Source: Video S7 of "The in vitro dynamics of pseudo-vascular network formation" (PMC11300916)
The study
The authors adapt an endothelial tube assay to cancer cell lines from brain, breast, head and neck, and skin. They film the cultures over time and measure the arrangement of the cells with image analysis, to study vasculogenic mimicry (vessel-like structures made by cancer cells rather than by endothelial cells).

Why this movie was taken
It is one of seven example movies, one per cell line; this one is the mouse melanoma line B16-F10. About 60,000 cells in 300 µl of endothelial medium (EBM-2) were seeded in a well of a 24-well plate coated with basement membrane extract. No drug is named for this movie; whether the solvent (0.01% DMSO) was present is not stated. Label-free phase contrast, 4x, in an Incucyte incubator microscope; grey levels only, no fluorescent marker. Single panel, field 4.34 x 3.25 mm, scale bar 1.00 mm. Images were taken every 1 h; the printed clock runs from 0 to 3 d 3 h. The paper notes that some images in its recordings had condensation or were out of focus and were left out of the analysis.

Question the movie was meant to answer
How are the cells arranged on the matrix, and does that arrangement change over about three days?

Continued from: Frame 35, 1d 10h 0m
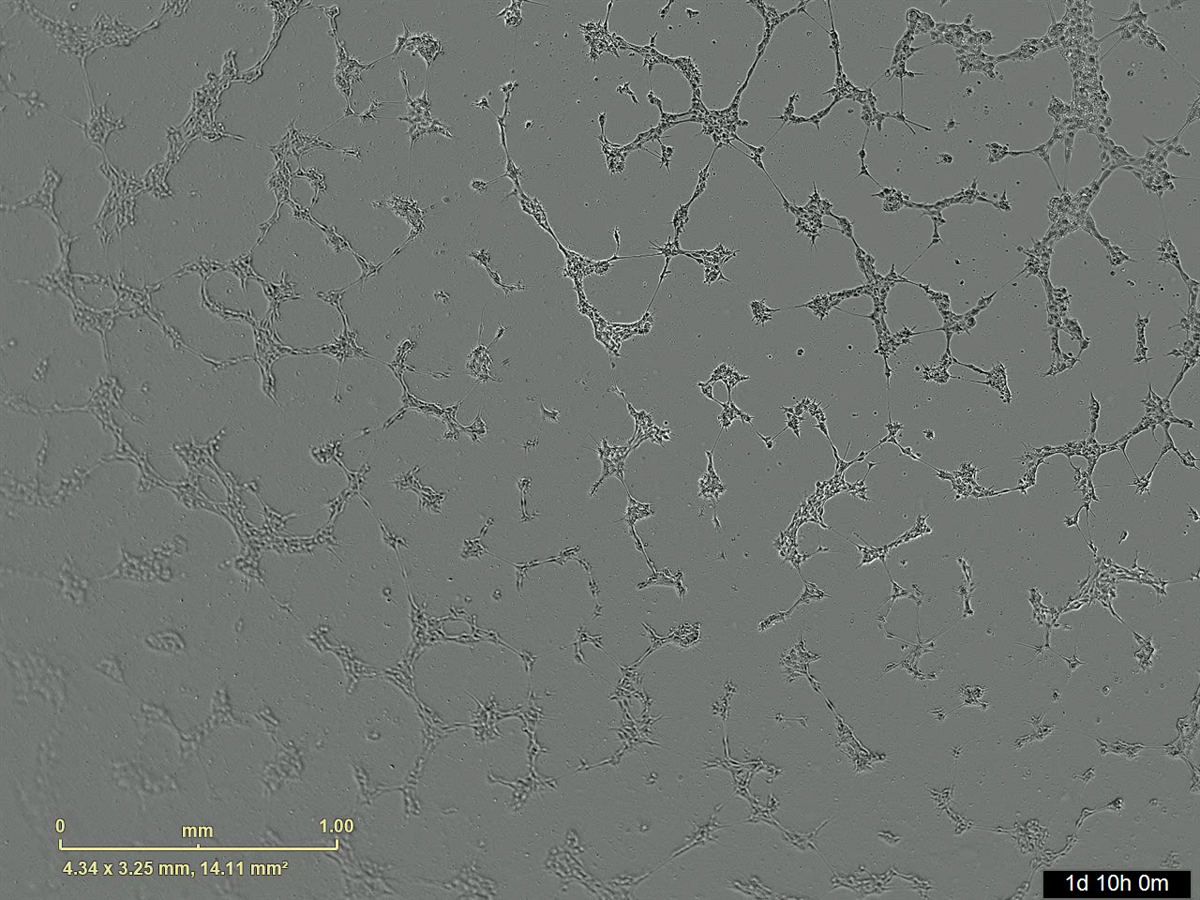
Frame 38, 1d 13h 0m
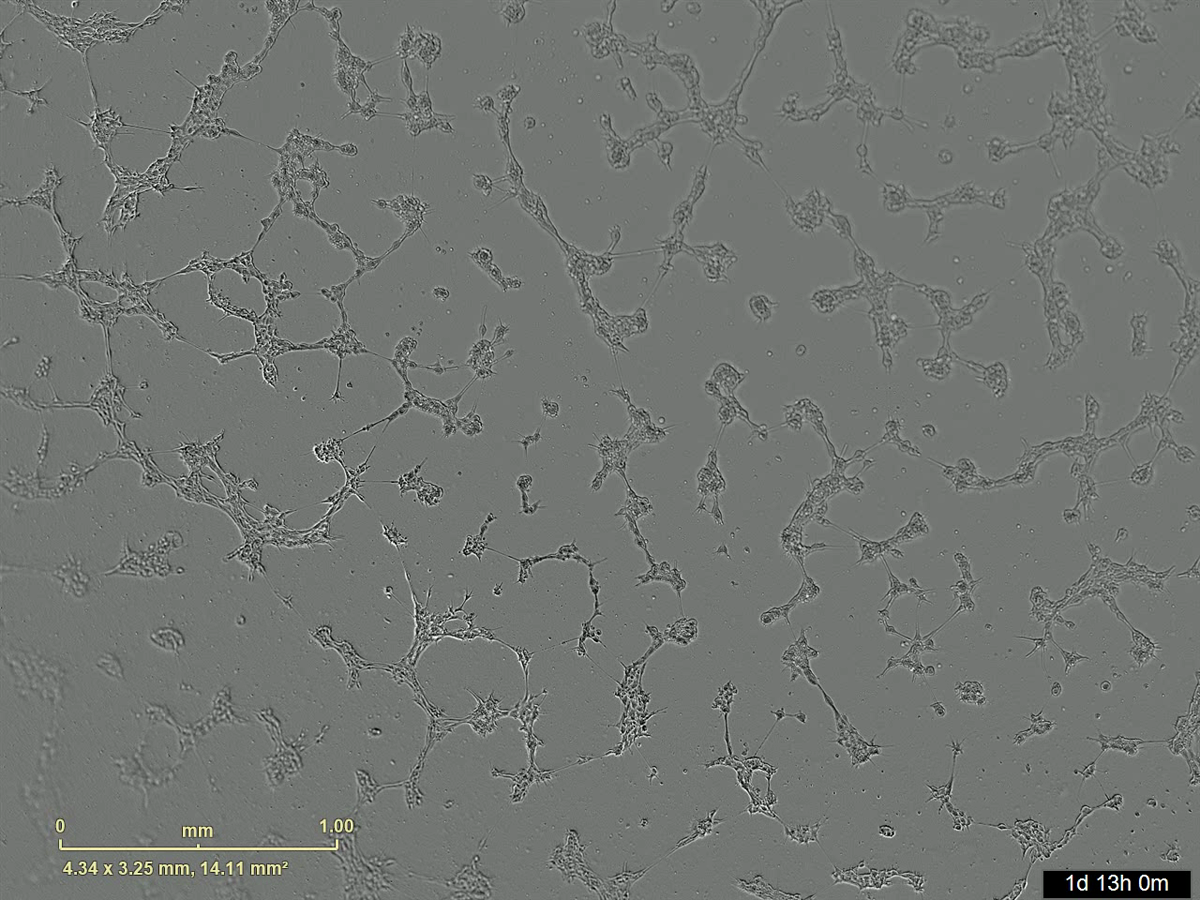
The melanoma network is contracting locally, with clusters tightening while the main cords stay put. Below and to the right of the U-shaped loop, a small cluster with an open centre narrows over 35–36 h; it looks filled at 37 h, but softer focus may hide a remaining gap. The fine process joining it to the spiky cluster beneath has held throughout, as has the link through the lone cell to the next cord. Cells probably pull inward with actomyosin once cohesion within a cluster outweighs their spreading on the gel.

The bridge below the U-shaped loop is now a long, fine strand, but it still spans the gap at 37 h, so it is stretched rather than severed. To its left, the file of cells joins the spiky cluster at 37 h as focus returns, with one cell partway along, so its interruption at 34–36 h was probably focus. Farther down, a bent file of cells looks continuous with clusters at both ends, perhaps for the same reason. Dense-region cells appear smooth only as focus shifts away. Gaps still show no infilling.

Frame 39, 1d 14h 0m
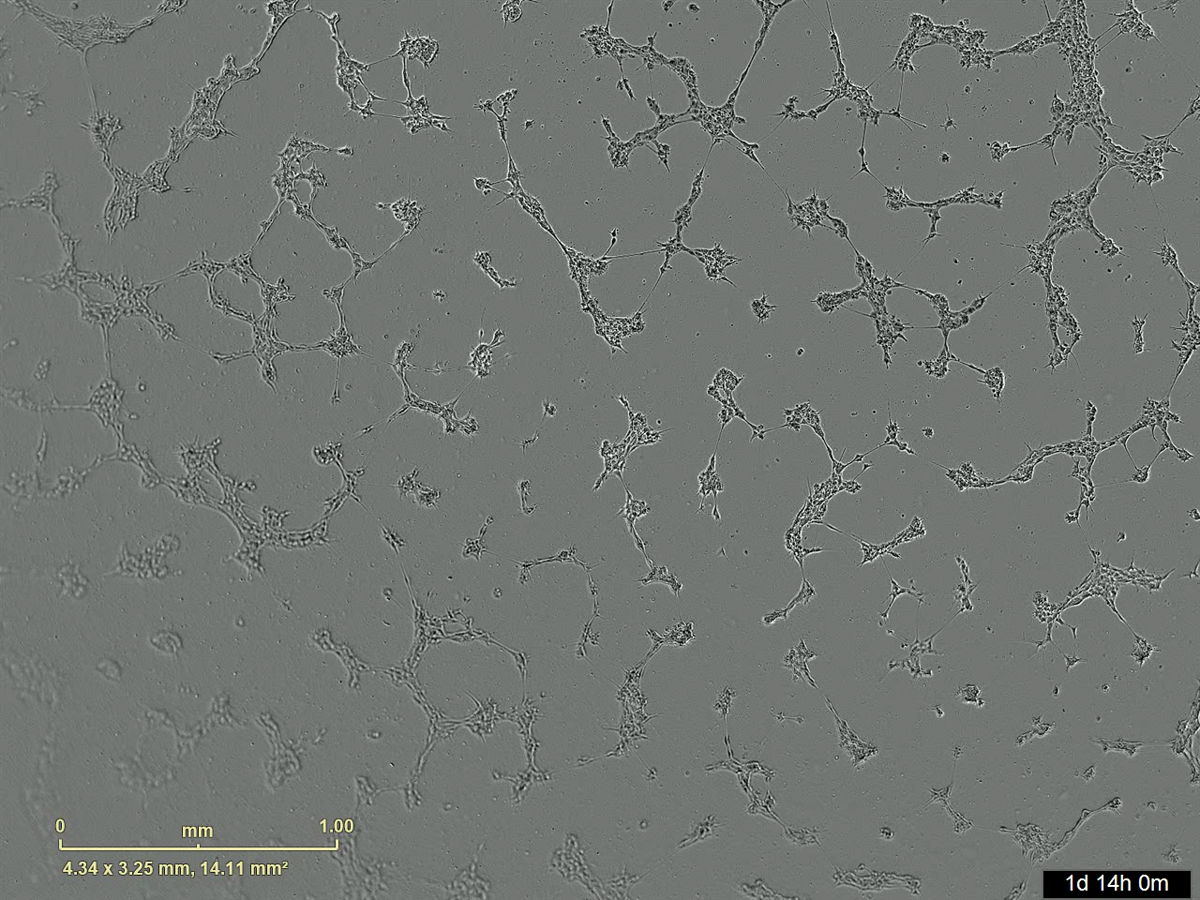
The melanoma network holds its layout over this hour, and most of its apparent loosening follows the focal plane. In the sparser area well below and to the right of the U-shaped loop, a narrow neck between two small clusters and a small ring of cells look interrupted at 38 h, as they did at 36 h, yet both were continuous at 37 h. They therefore cannot be counted as breaks. The diagonal file of cells below and to the left of the loop likewise fades into separate spindles as focus leaves it. The strand below the loop is now only faintly visible, so whether it is weakening is unclear.

Contraction is better supported. The open-centred cluster, sharp again, has a smaller hole than at 36 h, as expected if its cells are drawing inward. The U-shaped loop keeps both its fine strands, the one across its mouth and the one that replaced its right side, so these links still bear tension. Gaps are not filling. Smoother cells toward the lower left reflect defocus.

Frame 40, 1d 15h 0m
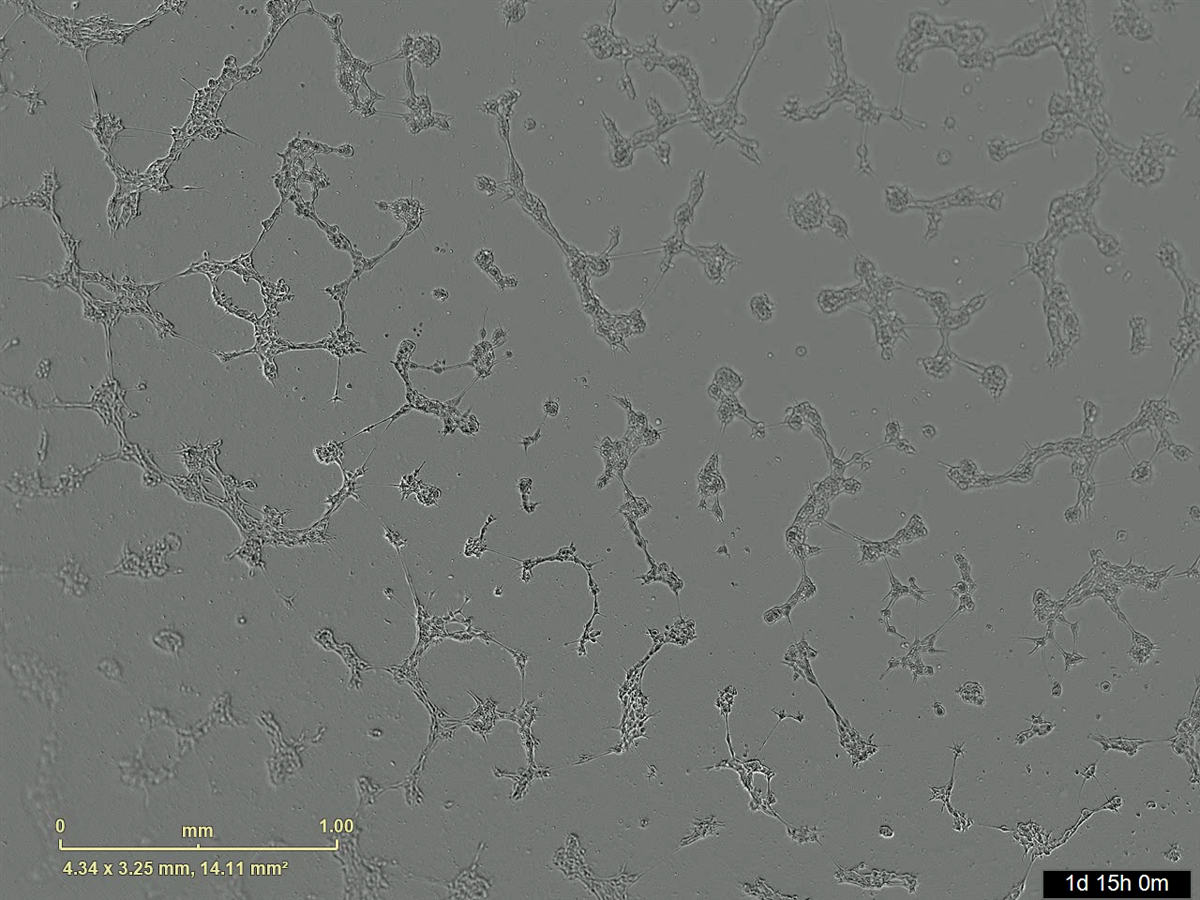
The melanoma network is parting several of its thinnest links. Below the U-shaped loop, the strand that spanned the gap at 37 h, and faintly at 38 h, no longer crosses; short stubs hang from the loop. Farther left, a process tying a junction of the larger mesh to a small cluster has withdrawn to a stub, and another, between the upper-left cord and the cells around a small ring, has parted too. Both were whole at 37 h in similar focus. Stubs left along the old line fit the recoil of links under tension, once pull exceeds the adhesion of one or two cells.

Other links are unchanged from 37 h. The diagonal file still reaches the compact cluster at its lower end, and the spiky cluster keeps both its strand with one cell partway along and a second process enclosing a small space. Their absence at 38 h was therefore probably focus, not breakage and rebuilding. The U-shaped loop and its cross-strand persist, and the gaps remain unfilled. Smoother cells on the other side of the field reflect defocus, not rounding.

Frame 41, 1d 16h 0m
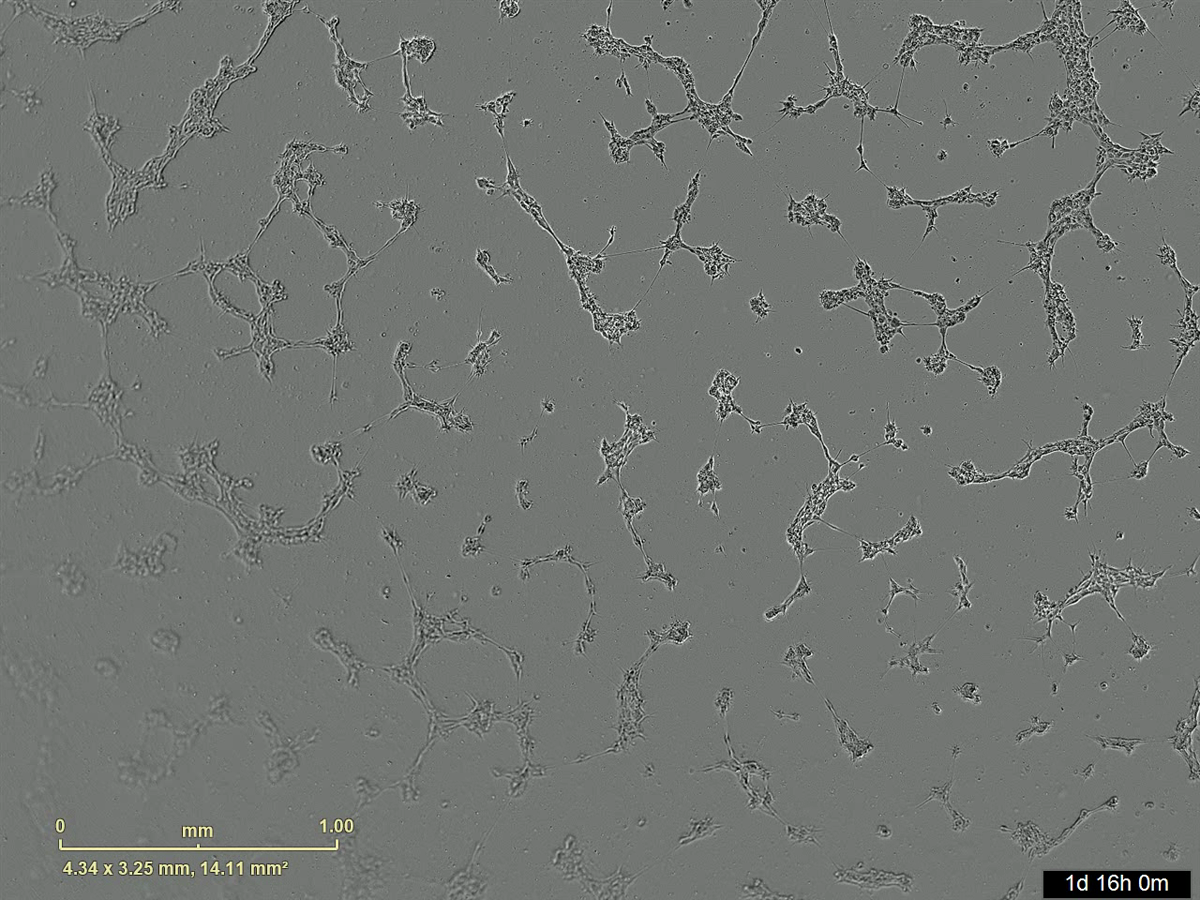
The melanoma network keeps its main cords and junctions over this hour, and much of its apparent change is focus rather than behaviour. Cells in the dense region are sharply spiky again, so they had not rounded up. Clusters right of the U-shaped loop likewise show many fine protrusions, consistent with continued grip on the gel. The U-shaped loop keeps its cross-strand, and a second fine process, the remnant of its right side, still runs from its lower end to the same branched cluster, so tension is probably shared between two links.

Below the loop the gap now holds no strand in sharp focus, only short spines on the loop's edge, so that link has indeed parted. The strand from the spiky cluster left of the loop looks thin and interrupted, and in the sparser area farther down and right the fine links among small clusters fade. These were whole an hour ago in better focus, so their loss cannot be claimed. Gaps remain unfilled.

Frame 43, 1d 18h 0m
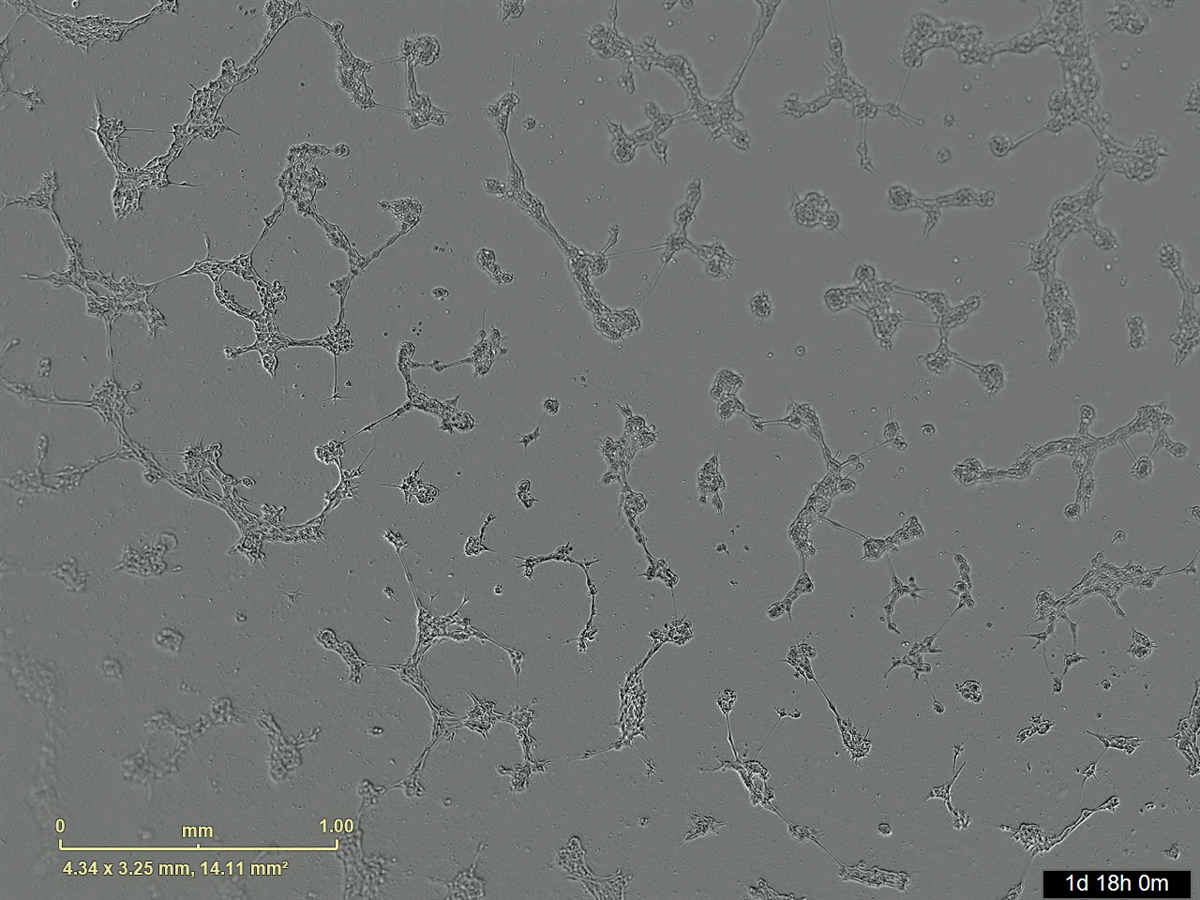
The melanoma network keeps its main cords but is shedding more thin links. Left of the U-shaped loop, the spiky cluster keeps the strand with cells along it but has lost its second process to the cord below, so the small space is no longer enclosed. In the sparser area, the small ring of cells has opened on one side. At the lower right, a tapered leg from a large cord has withdrawn from the compact cluster it reached at 39–40 h. These gaps hold when similar focus is compared, and the leg's retreat toward its cord fits contractile pull exceeding grip.

Other links endure. Two of the small clusters stay joined by a tapered process, and the stalk joining two others runs unbroken. Nearer mid-field, a star-shaped cell keeps a fine process to a small rounded cluster; its spindle look at 40–41 h was soft focus. The U-shaped loop keeps both fine strands. Gaps remain unfilled. Dense-region cells look round and smooth at 42 h only as focus leaves them, having been spiky at 41 h.

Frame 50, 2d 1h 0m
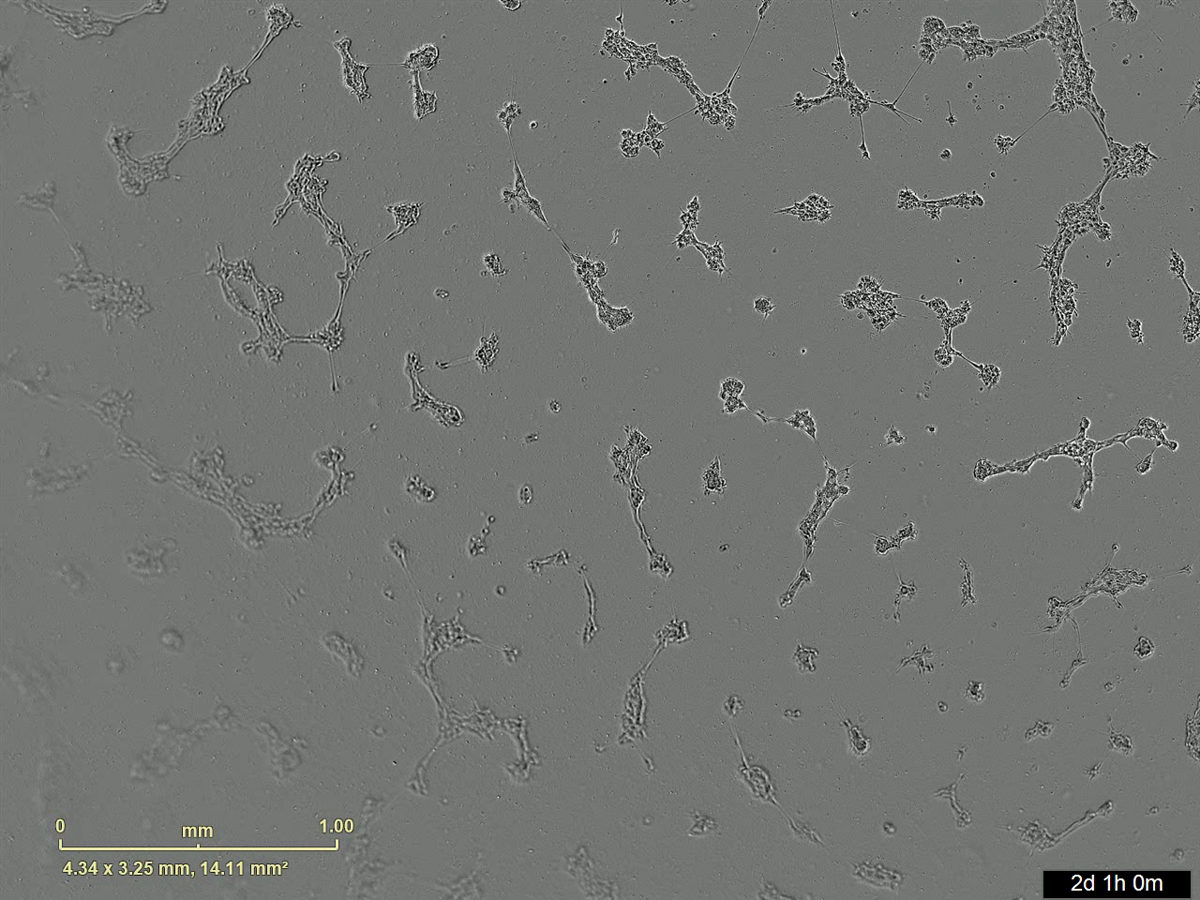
The melanoma network is now fragmenting as clusters compact and links thin or part, with few lasting replacements. The U-shaped loop still holds two fine strands to the branched cluster at 44 h, but loses both by 48–49 h, and its main cord thins to a narrow process midway. Above it, a broad arm between two clusters is reduced by about 45 h to a single fine process, which still holds. To its right, a large cluster draws in its lobes and loses the lower of two links to its neighbour. The cord below narrows to a strand beneath its head, and a star-shaped cell nearby loses its process to a rounded cluster. Across the field, a larger mesh beside a small ring opens, though the ring persists.

Links breaking while clusters tighten suggests actomyosin pull and cell–cell cohesion now exceed grip on the gel. Softened or degraded matrix could also contribute (a laminin peptide raises B16-F10 MMP-9 secretion, PMC2364181), as could cells weakened by depleted medium. The thickest cords endure, probably because many cells share the load. Gaps stay empty, so any division is not rebuilding connections. Smooth cells on the defocused side cannot be judged.

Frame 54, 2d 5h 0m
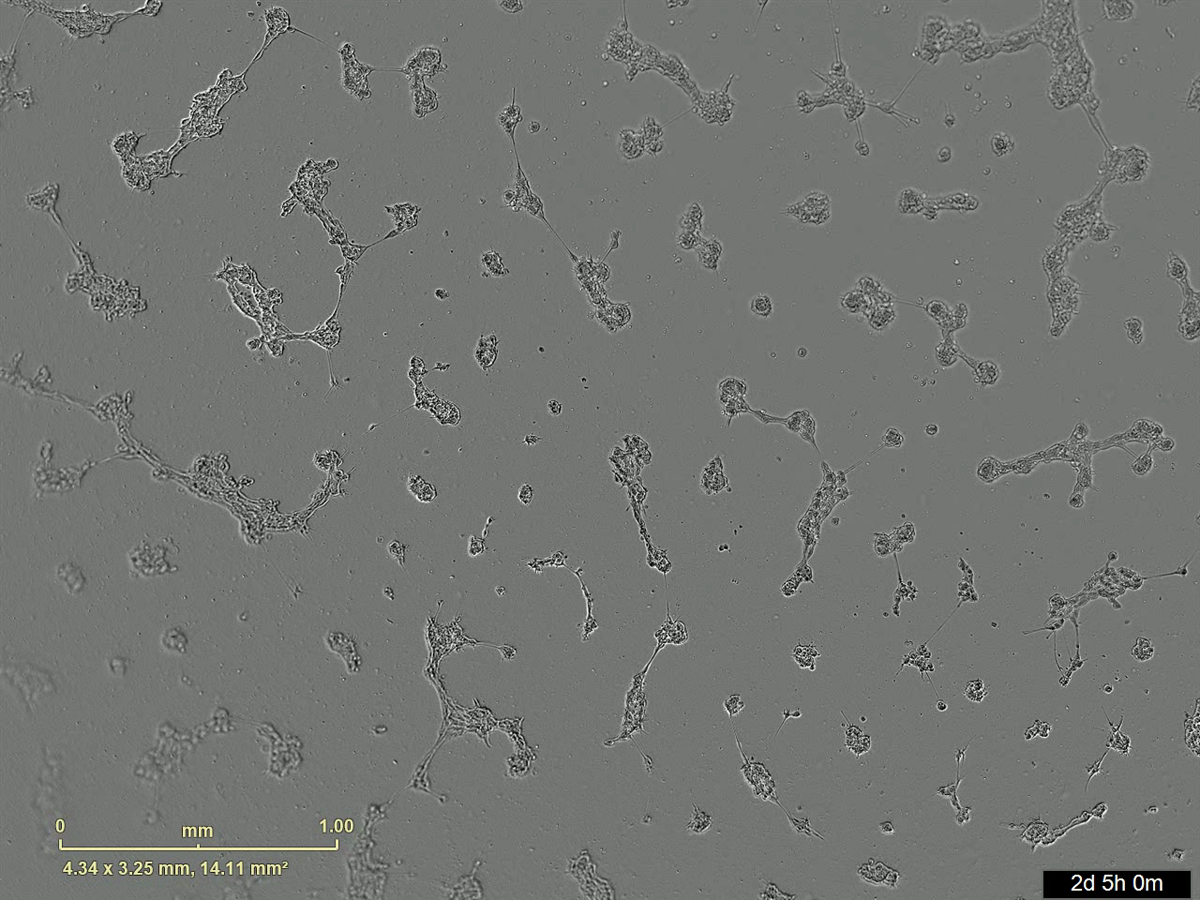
The melanoma network is still breaking into compact clusters, while one thin bridge is reinforced. In mid-field, a rounded cluster and the head of the long cord beside it stay joined: the process between them, fine and faint at 49 h, is a continuous file of cells at 50–53 h. Softer focus exaggerates the change, but it fits adhesion strengthening a link already in place. The head's neck to its own cord thins meanwhile, leaving two facing points by 53 h.

Elsewhere old links fail. Left of mid-field, the arm between a spiky cluster and a lobed neighbour, in place since 32 h, is whole at 50 h but gone by 53 h, leaving a small remnant; the spiky cluster is rounder. The diagonal file below now ends at a single cell short of its lower cluster. A small cluster below them has lost its long process, and a thin strand right of the bridged cord disappears. Cells there probably retract as contractile pull outlasts their grip.

The thick cords persist and the gaps stay unfilled. Smooth outlines in the dense region are defocus: those cells were spiky at 51–52 h.

